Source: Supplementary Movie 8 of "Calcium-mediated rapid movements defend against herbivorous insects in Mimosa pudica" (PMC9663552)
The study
The authors work on the sensitive plant Mimosa pudica, which folds its leaflets when touched or wounded. They image calcium in the cytosol and record electrical signals in its leaves, and ask how the leaf movements are triggered and what they are for.

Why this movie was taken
To record calcium and electrical activity at the same time in one wounded leaf. The plant expresses the calcium sensor GCaMP6f (LjUBQ1 promoter; brighter when calcium rises), shown in false colour; no colour scale is given. No drug treatment is mentioned. Left: the leaf, laid upside down under a fluorescence stereomicroscope, with two recording electrodes on the rachilla (the axis bearing the leaflets), presumably the rods entering from the sides. A white arrow labelled "wounding" marks the leaflet cut with scissors at 0 s. Right: graph of GCaMP6f signal (ΔF/F0, red, left axis) and surface potential (mV, blue, right axis), each in a dark and a light shade, for two positions on the rachilla. Images every 0.2 s; printed clock 0.0 to 59.8 s. No scale bar is visible.

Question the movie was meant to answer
After one leaflet is wounded, do calcium, surface potential and leaflet position change, where and when, and how do the changes relate in time?

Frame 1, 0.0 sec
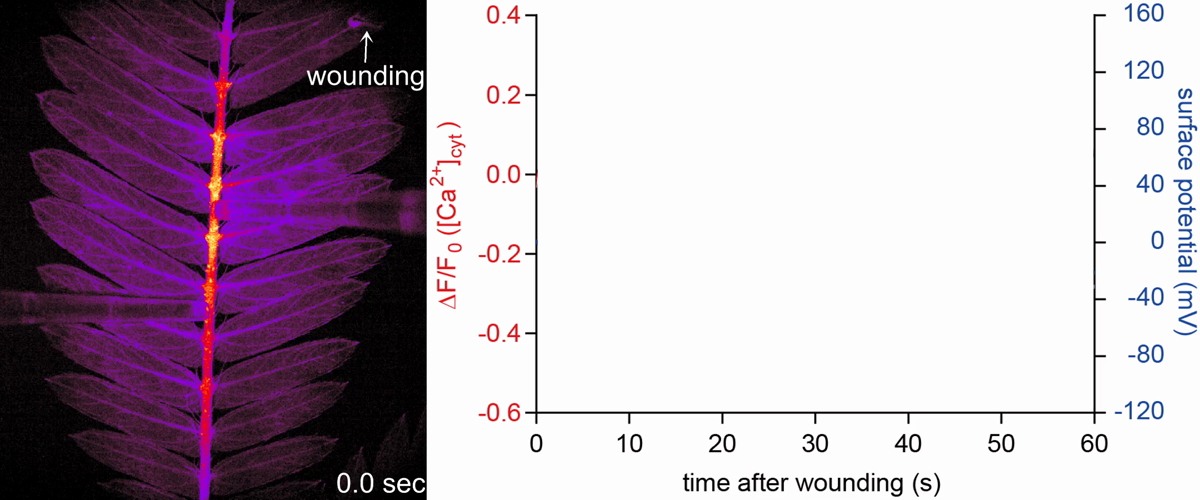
This is a pinna of Mimosa pudica: paired leaflets hang on the rachilla, each joined to it by a small motor organ, the tertiary pulvinus. From other work, a wound sends a signal along the vascular tissue. When it reaches a pulvinus, motor cells on one side lose ions, then water and turgor, and the leaflet folds within about a second. Long-distance wound signals in other plants pair membrane depolarisation with a rise in cytosolic calcium. Cutting one leaflet tests whether the two travel together here and whether they precede folding: GCaMP6f reports calcium, and two electrodes spaced along the rachilla, with several leaflet pairs still beyond the farther one, report surface potential.

At the moment of cutting, the leaf is still at rest. All visible leaflets are spread open, so their pulvini are presumably still turgid, and neither trace has yet developed. GCaMP6f is already brightest in the rachilla, especially at leaflet bases, and fainter along the veins, but this raw resting signal probably reflects sensor abundance, tissue thickness and illumination as much as calcium. A small bright spot at the cut leaflet's tip may be the first local calcium rise at the wound; without an earlier frame, that remains a guess.

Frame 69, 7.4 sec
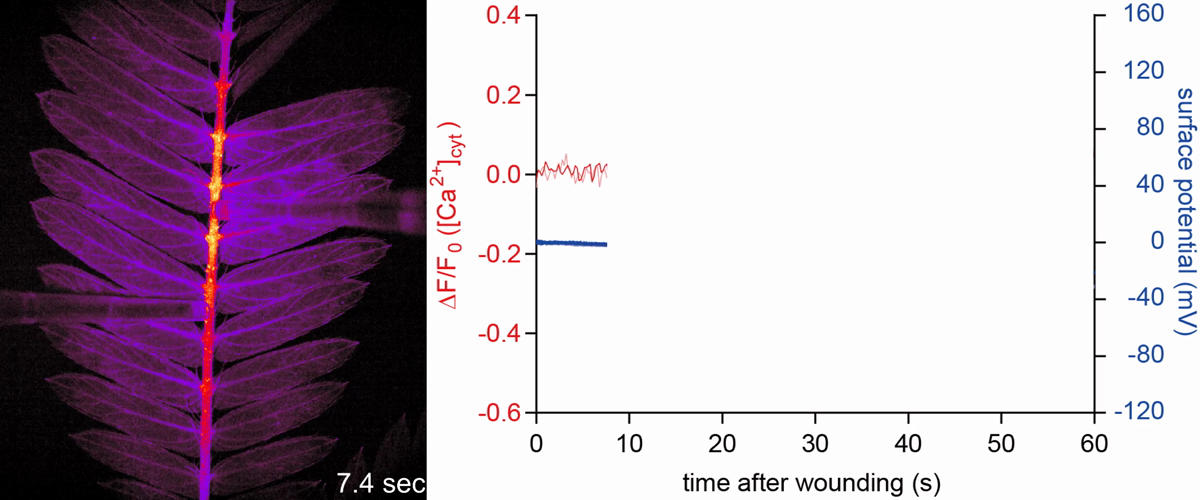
The wounded leaflet responds first: between about 1.6 and 2.6 s it swings toward the tip of the rachilla, then turns edge-on more slowly until about 6 s and stays there. The next leaflet toward the tip on the same side narrows with it, while the wounded leaflet's opposite partner and all leaflets nearer the electrodes stay open. The jolt of the scissors probably excited the wounded leaflet's own pulvinus. GCaMP6f there is high from the first frame and fades over about 8 s, although the leaflet's new angle may contribute. The neighbour's pulvinus brightens briefly just as the moving leaflet overlaps it, so contact may have triggered it too. The bright spot at the cut does not change before the movement carries it out of view, so it could be a calcium rise already complete or simply cut tissue.

Farther along the rachilla, the system is still at rest. GCaMP6f at both measured positions fluctuates within about 0.05 of baseline, and both surface potentials stay near 0 mV with a drift of only a millivolt or two. Any long-distance signal therefore has not reached the electrodes by 7.4 s; it may still be travelling through the wounded leaflet, or be held up where that leaflet joins the rachilla.

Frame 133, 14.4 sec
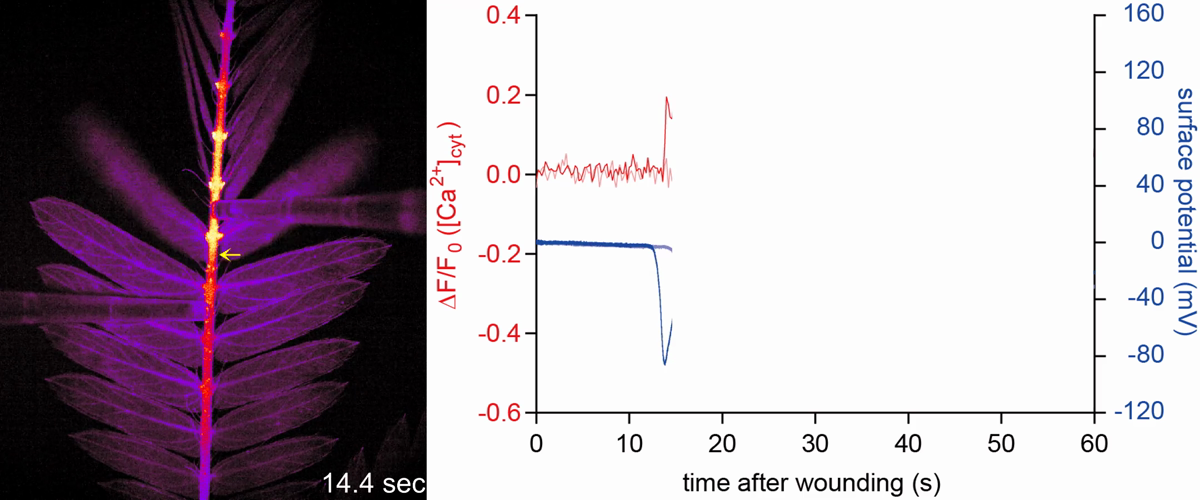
The long-distance signal has now entered the rachilla, pairing a calcium rise with depolarisation and folding leaflets in sequence. It emerges where the wounded leaflet is attached: the pulvinus of that leaflet's opposite partner brightens at 11.6 s and the partner starts to fold 0.2 s later. GCaMP6f then spreads both ways, reaching the next node toward the tip at about 12.4 s and, toward the electrodes (yellow arrow), passing about one leaflet pair per second. At each pair the pulvini brighten 0.2–0.4 s before the leaflets swing, and leaflets ahead of the front stay open, so folding is probably triggered locally as motor cells are excited and lose turgor.

At the nearer electrode, surface potential starts falling near 12.5 s, reaches about −85 mV near 13.8 s and is already recovering. The plotted calcium jumps to roughly 0.2 near 14 s, apparently just beyond the electrode; in the leaf the front crosses the electrode at about 13.4 s, during the steepest fall in potential. Voltage therefore starts first, but the electrode could sense the approaching field, and the sensor adds delay. Both far traces remain near baseline.

Because the wave begins at the wounded leaflet's base only after 11 s, the wait was spent within that leaflet or its pulvinus. A companion recording from this study shows calcium creeping along a cut leaflet's vein for many seconds before it spreads along the rachilla, which fits.

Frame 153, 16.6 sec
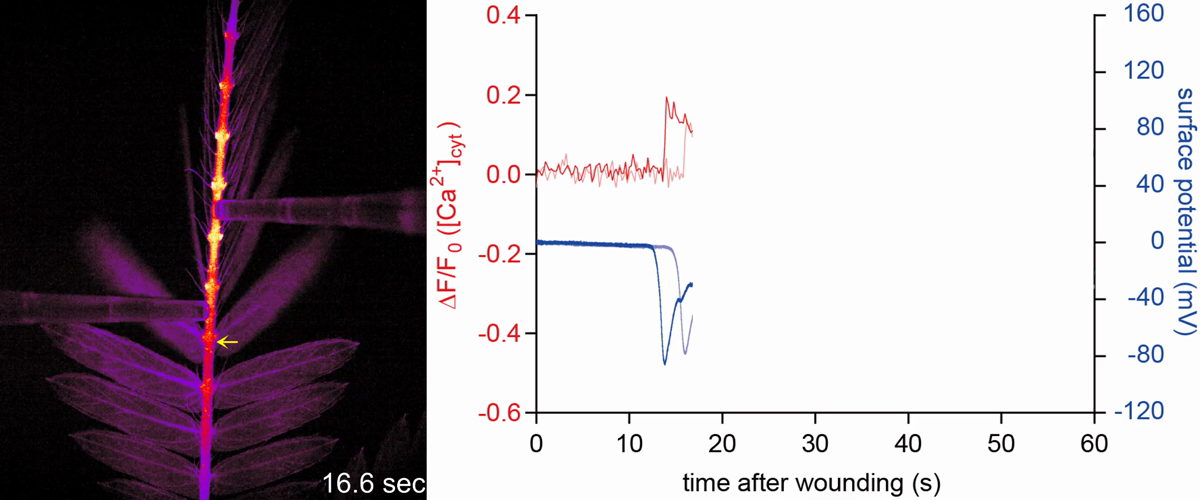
The paired signal has now passed the far electrode, where it repeats the sequence seen at the near one. Far surface potential begins falling near 14.5 s, troughs around −80 mV near 16.0 s and is recovering; GCaMP6f there jumps to roughly 0.13 at about 15.8–16.0 s. Voltage and calcium each arrive about 2 s later than at the near site, so they travel together. The little-diminished voltage swing suggests cells regenerate the signal as it advances, probably by exciting their neighbours.

Voltage again begins to fall about a second before the calcium front arrives, and falls fastest, near 15.6 s, as the front crosses the electrode. The early start is thus reproducible, though approaching field and sensor delay could still explain it.

Of the two leaflet pairs between the electrodes, the second begins to fold at about 15.4 s. The next pair's pulvini brighten near 16.2 s and its leaflets, which start about 0.2 s later, are mid-swing at 16.6 s; pairs beyond stay open. Behind the front, near calcium declines to about 0.11 and its potential climbs to about −30 mV, after a brief pause of uncertain cause.

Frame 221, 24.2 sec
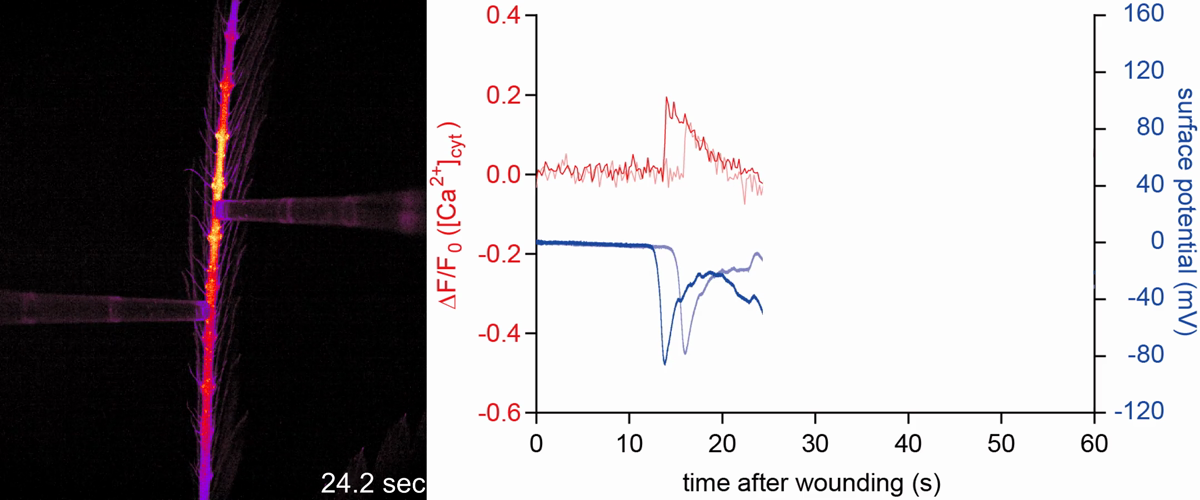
The signal has run through the rest of the visible rachilla, and the cells behind it are clearing their calcium. Beyond the far electrode the GCaMP6f front passes about one leaflet pair every 1.0–1.4 s, only slightly slower than nearer the wound, and reaches the edge of view near 20.4 s. Each pair folds a few tenths of a second after it passes, and the last visible pair has closed by about 22.8 s. This persistent advance supports regeneration by successive cells rather than a fading signal.

GCaMP6f returns to baseline at both recorded sites by about 22 s, probably as pumps and exchangers remove calcium; the dip just below zero may reflect noise or leaflet movement. Leaflets nevertheless stay folded, so calcium need not remain high to hold them shut. In other work, motor cells regain ions and turgor over minutes.

Electrical recovery is incomplete and diverges. Far potential climbs to about −10 mV, whereas near potential peaks around −22 mV near 19 s, then sinks to about −50 mV. Both show a small upward bump at about 23.5 s; being simultaneous, it is probably an effect on the shared reference or of movement. The near sag is probably a second response: on the wound side of the near electrode, rachilla cells brighten again from about 20 to 23 s, and this slow brightening creeps toward the electrode.

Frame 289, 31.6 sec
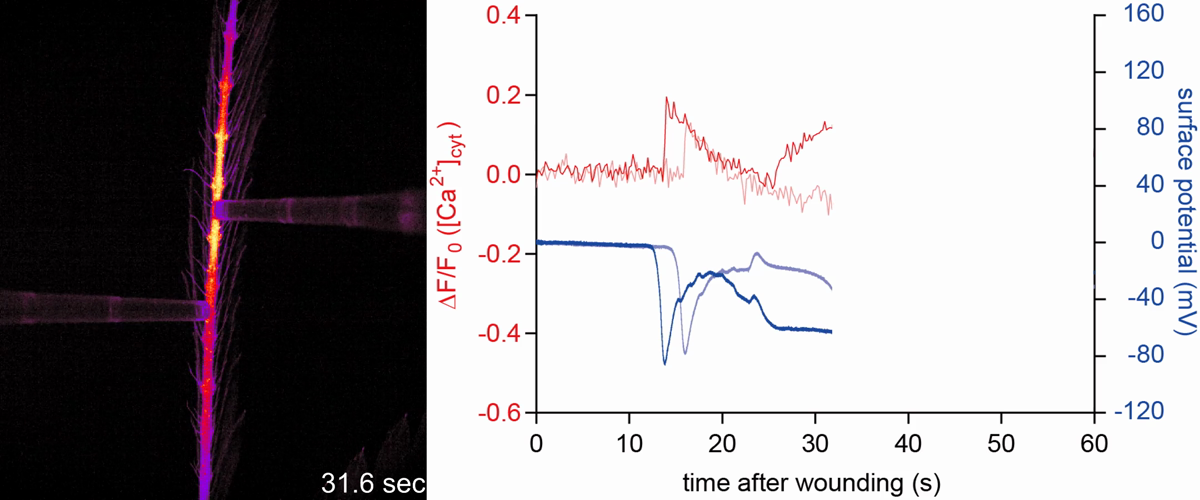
The second, slower calcium response now passes the near electrode and creeps toward the far one. GCaMP6f at the near site turns upward at about 25.5 s and climbs gradually to roughly 0.12, unlike the abrupt first jump. Between the electrodes the brightening front needs some 4–5 s per leaflet pair, about a quarter of the first wave's speed, and nears the far electrode by about 31 s. Calcium at the far site stays slightly below baseline.

The near surface potential had already sunk to about −60 mV by 26 s and then holds there, so its slow fall again precedes calcium, here by several seconds. The matching calcium rise makes an electrode-contact fault unlikely. Far potential, after a brief peak near −8 mV, slides to about −32 mV, faster after 30 s; the second response may be approaching.

Earlier recordings in Mimosa found that cutting leaves evokes an action potential followed, after a delay, by a longer variation potential (PMC10198565), a slower wound signal thought to depend on chemicals carried in the xylem (PMC7284940). Something similar is plausible here. The leaflets are already shut and stay so, so this phase produces no visible movement.

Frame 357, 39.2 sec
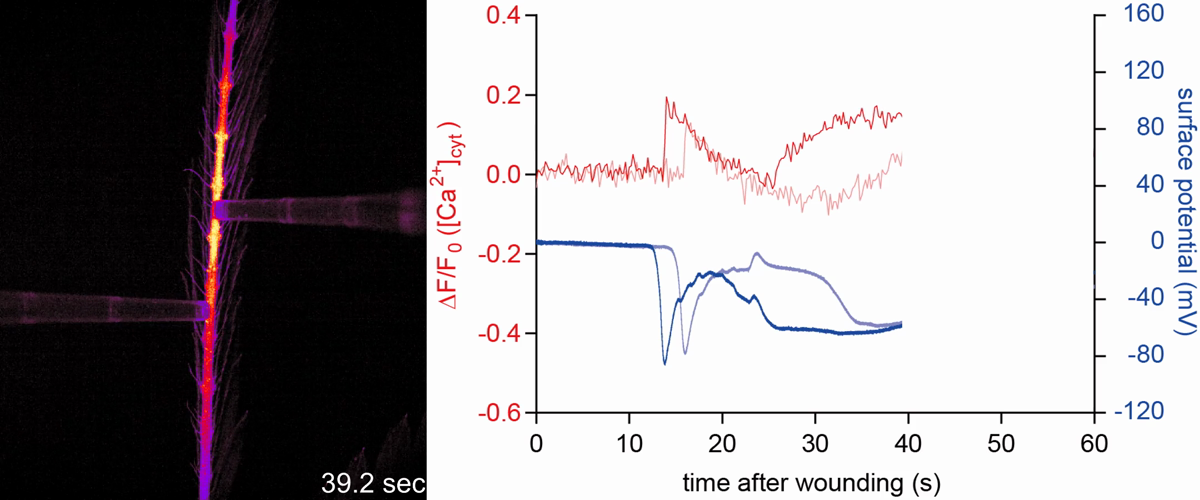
The second, slower response has now reached the far electrode and is running on beyond it. Far surface potential falls from about −32 to −57 mV by 35 s and then levels off, while GCaMP6f there turns upward from about −0.08 near 32 s and climbs gradually to about 0.04. Voltage again moves first. Both signals arrive roughly 7–9 s after their near-site counterparts, against 2 s for the first wave, making this response about four times slower over the same stretch. Past the far electrode, the rachilla is brightening as far as the next leaflet pair by the end of this interval.

Near the first electrode, calcium levels off around 0.15 from about 34 s, and both potentials settle near −60 mV, with only a few millivolts of recovery. Cells thus hold a sustained response instead of firing a brief spike, which fits a wound chemical or pressure change spreading through the xylem better than cell-to-cell excitation, though neither is shown here. The leaflets simply stay folded, so this wave probably serves something other than movement, perhaps wound-defence signalling.

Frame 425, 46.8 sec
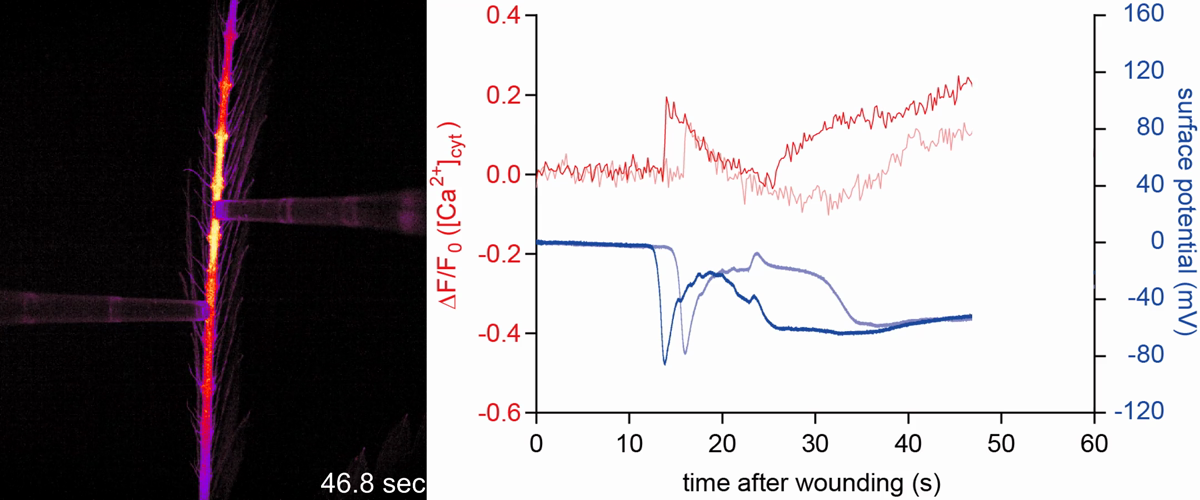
The second response is now building in calcium while the membranes slowly recover, so the two signals no longer move together. GCaMP6f near the first electrode has climbed again since about 39 s, from roughly 0.15 to 0.23, passing its first-wave peak; the levelling I described earlier was therefore only a pause. At the far site it rises from about 0.04 to 0.1 by 41 s, then changes little, while the slow brightening spreads to the second leaflet pair beyond that electrode.

Over the same seconds, near surface potential drifts up from about −58 to −52 mV and far potential from about −57 to −54 mV, until the two meet near 44 s. Cells thus stay largely depolarised, but the extra calcium cannot simply follow further depolarisation. Continued entry through channels opened by wound chemicals, release from internal stores or slowed removal could each explain it; none is tested here.

The leaflets stay folded without visible change, so even calcium above the first peak adds no movement once they are shut.

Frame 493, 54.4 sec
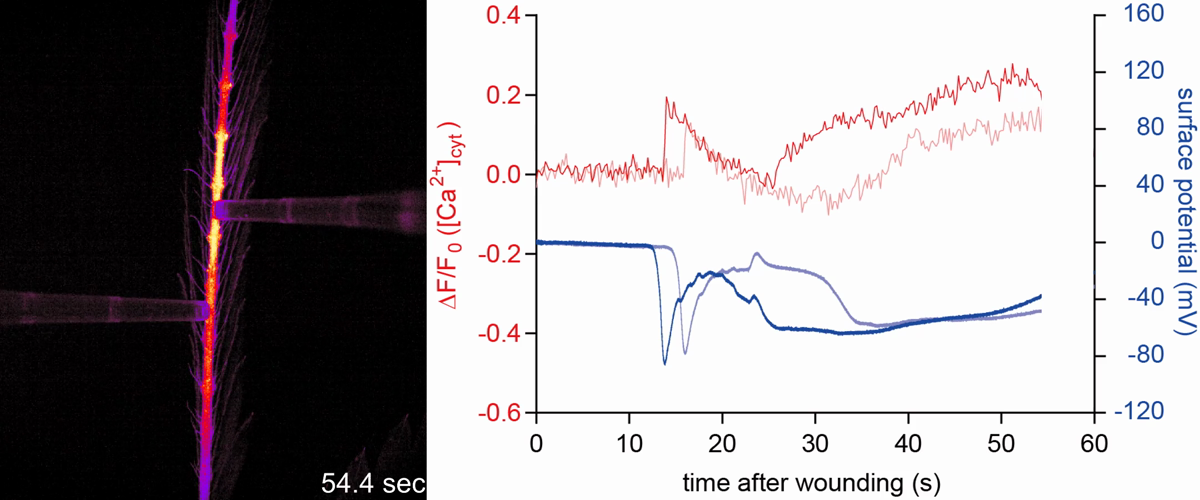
The cells near the first electrode, the earlier of the two recorded sites to enter the second response, are now the earlier to leave it. Near surface potential recovers from about −52 to −38 mV, and its climb steepens after roughly 50 s, while far potential creeps only from about −54 to −48 mV. Rachilla cells closer to the wound are dimming as well. Recovery thus seems to follow the order of arrival along the rachilla, as expected if each region runs its own timed response.

Calcium lags again. Near GCaMP6f levels off around 0.25 from about 50 s and slips to about 0.2 in the last second, a drop still too close to the noise to call a decline; far calcium edges up from about 0.11 to 0.14. Membranes therefore begin repolarising while calcium is still high. In other plants, plasma-membrane proton pumps help end slow wound depolarisations, and their reactivation is plausible here, but closing channels could do the same.

The leaflets remain folded, so this electrical recovery has not yet brought visible reopening.

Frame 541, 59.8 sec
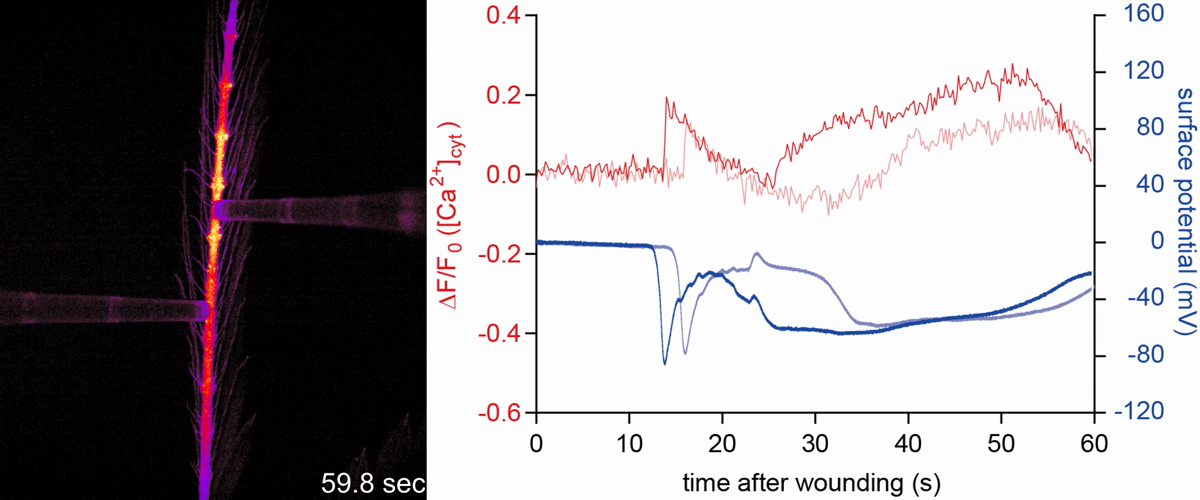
Cells near the first electrode are now ending their second response, and those at the far one have begun to follow. Near GCaMP6f falls from about 0.2 to 0.04, and the rachilla dims on the near side of the inter-electrode stretch, so the dip I called too close to noise was the start of a real decline. This calcium took over 25 s to build but drops within about 7 s, suggesting that entry or release shuts off while pumps and exchangers keep removing it.

Near potential climbs from about −38 to −22 mV, slowing at the end. Far potential rises from −48 to −33 mV, steepening after about 55 s, and far calcium slips from about 0.14 to 0.08 after 57 s. Recovery thus spreads in order of arrival, with voltage again leading calcium, though neither potential is back at baseline.

The leaflets stay folded, so reopening must need slower restoration of motor-cell ions and turgor, beyond this recording.

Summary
The rachilla carries a wound signal in which calcium and membrane voltage change together, and pulvini convert it into leaflet folding. Soon after cutting (1.6–2.6 s), only the wounded leaflet and its same-side neighbour moved, probably from the jolt; both electrode sites stayed quiet until about 12 s. At 11.6 s a fast wave entered the rachilla at the wounded leaflet's base and spread both ways. Surface potential dipped about 80 mV, indicating depolarisation, from about 12.5 s at the near electrode and 14.5 s at the far one. The calcium front crossed each electrode about a second later, during the steepest fall. Each leaflet pair folded 0.2–0.6 s after its pulvini brightened, probably because motor cells lost ions and turgor, and the last visible pair had closed by about 22.8 s. Calcium returned to baseline by about 22 s, but the leaflets stayed shut. A slower response followed: near calcium rose from about 25.5 s and far calcium from about 32 s, with sustained depolarisation. By 59.8 s voltage and calcium were recovering in order of arrival, without reopening.

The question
Yes: calcium, surface potential and leaflet position all change, in sequence along the rachilla. The movie answers where and when clearly. At 14.4 s the near site has responded, the far site has not, and leaflets are folded behind the front but open ahead of it; by 16.6 s the far site has followed. Calcium rises in the pulvini before each pair moves. The order of voltage and calcium is answered partly: voltage starts first at both sites, but electrodes may sense the approaching field and the sensor adds delay. The frames from 31.6 to 59.8 s show a second response without movement. One leaf shows correlation and cannot show cause. In the study's La3+-treated leaf, cutting gave no calcium wave, no voltage change and no folding, which suggests calcium entry is needed, although La3+ can block other channels too.

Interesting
First, the slower second response takes 7–9 s between electrodes, against 2 s for the first wave. It may be a separate signal, perhaps carried by wound chemicals in the xylem and serving defence. A second untreated leaf in this study shows the same two phases, and cutting Mimosa leaves is known to give an action potential followed by a delayed variation potential (PMC10198565). I am confident it occurs, unsure of its cause. Glutamate applied to the cut, glutamate-receptor-like channel mutants and defence-gene assays could test this.

Second, about 11.6 s pass before a wave that then covers roughly one leaflet pair per second. It starts at the wounded leaflet's base, so the delay lies in that leaflet or its pulvinus. Another recording shows calcium creeping along a cut leaflet's vein before the rachilla responds, so slow travel in the vein is likely; cutting at different distances from the pulvinus would test it.

Third, calcium and voltage part company late: near calcium climbs to about 0.25 while potential recovers from about −58 to −38 mV. Calcium may then come from stores or slowed removal. I am moderately sure, since folded leaflets could affect fluorescence; a ratiometric sensor with channel or pump inhibitors could test it.

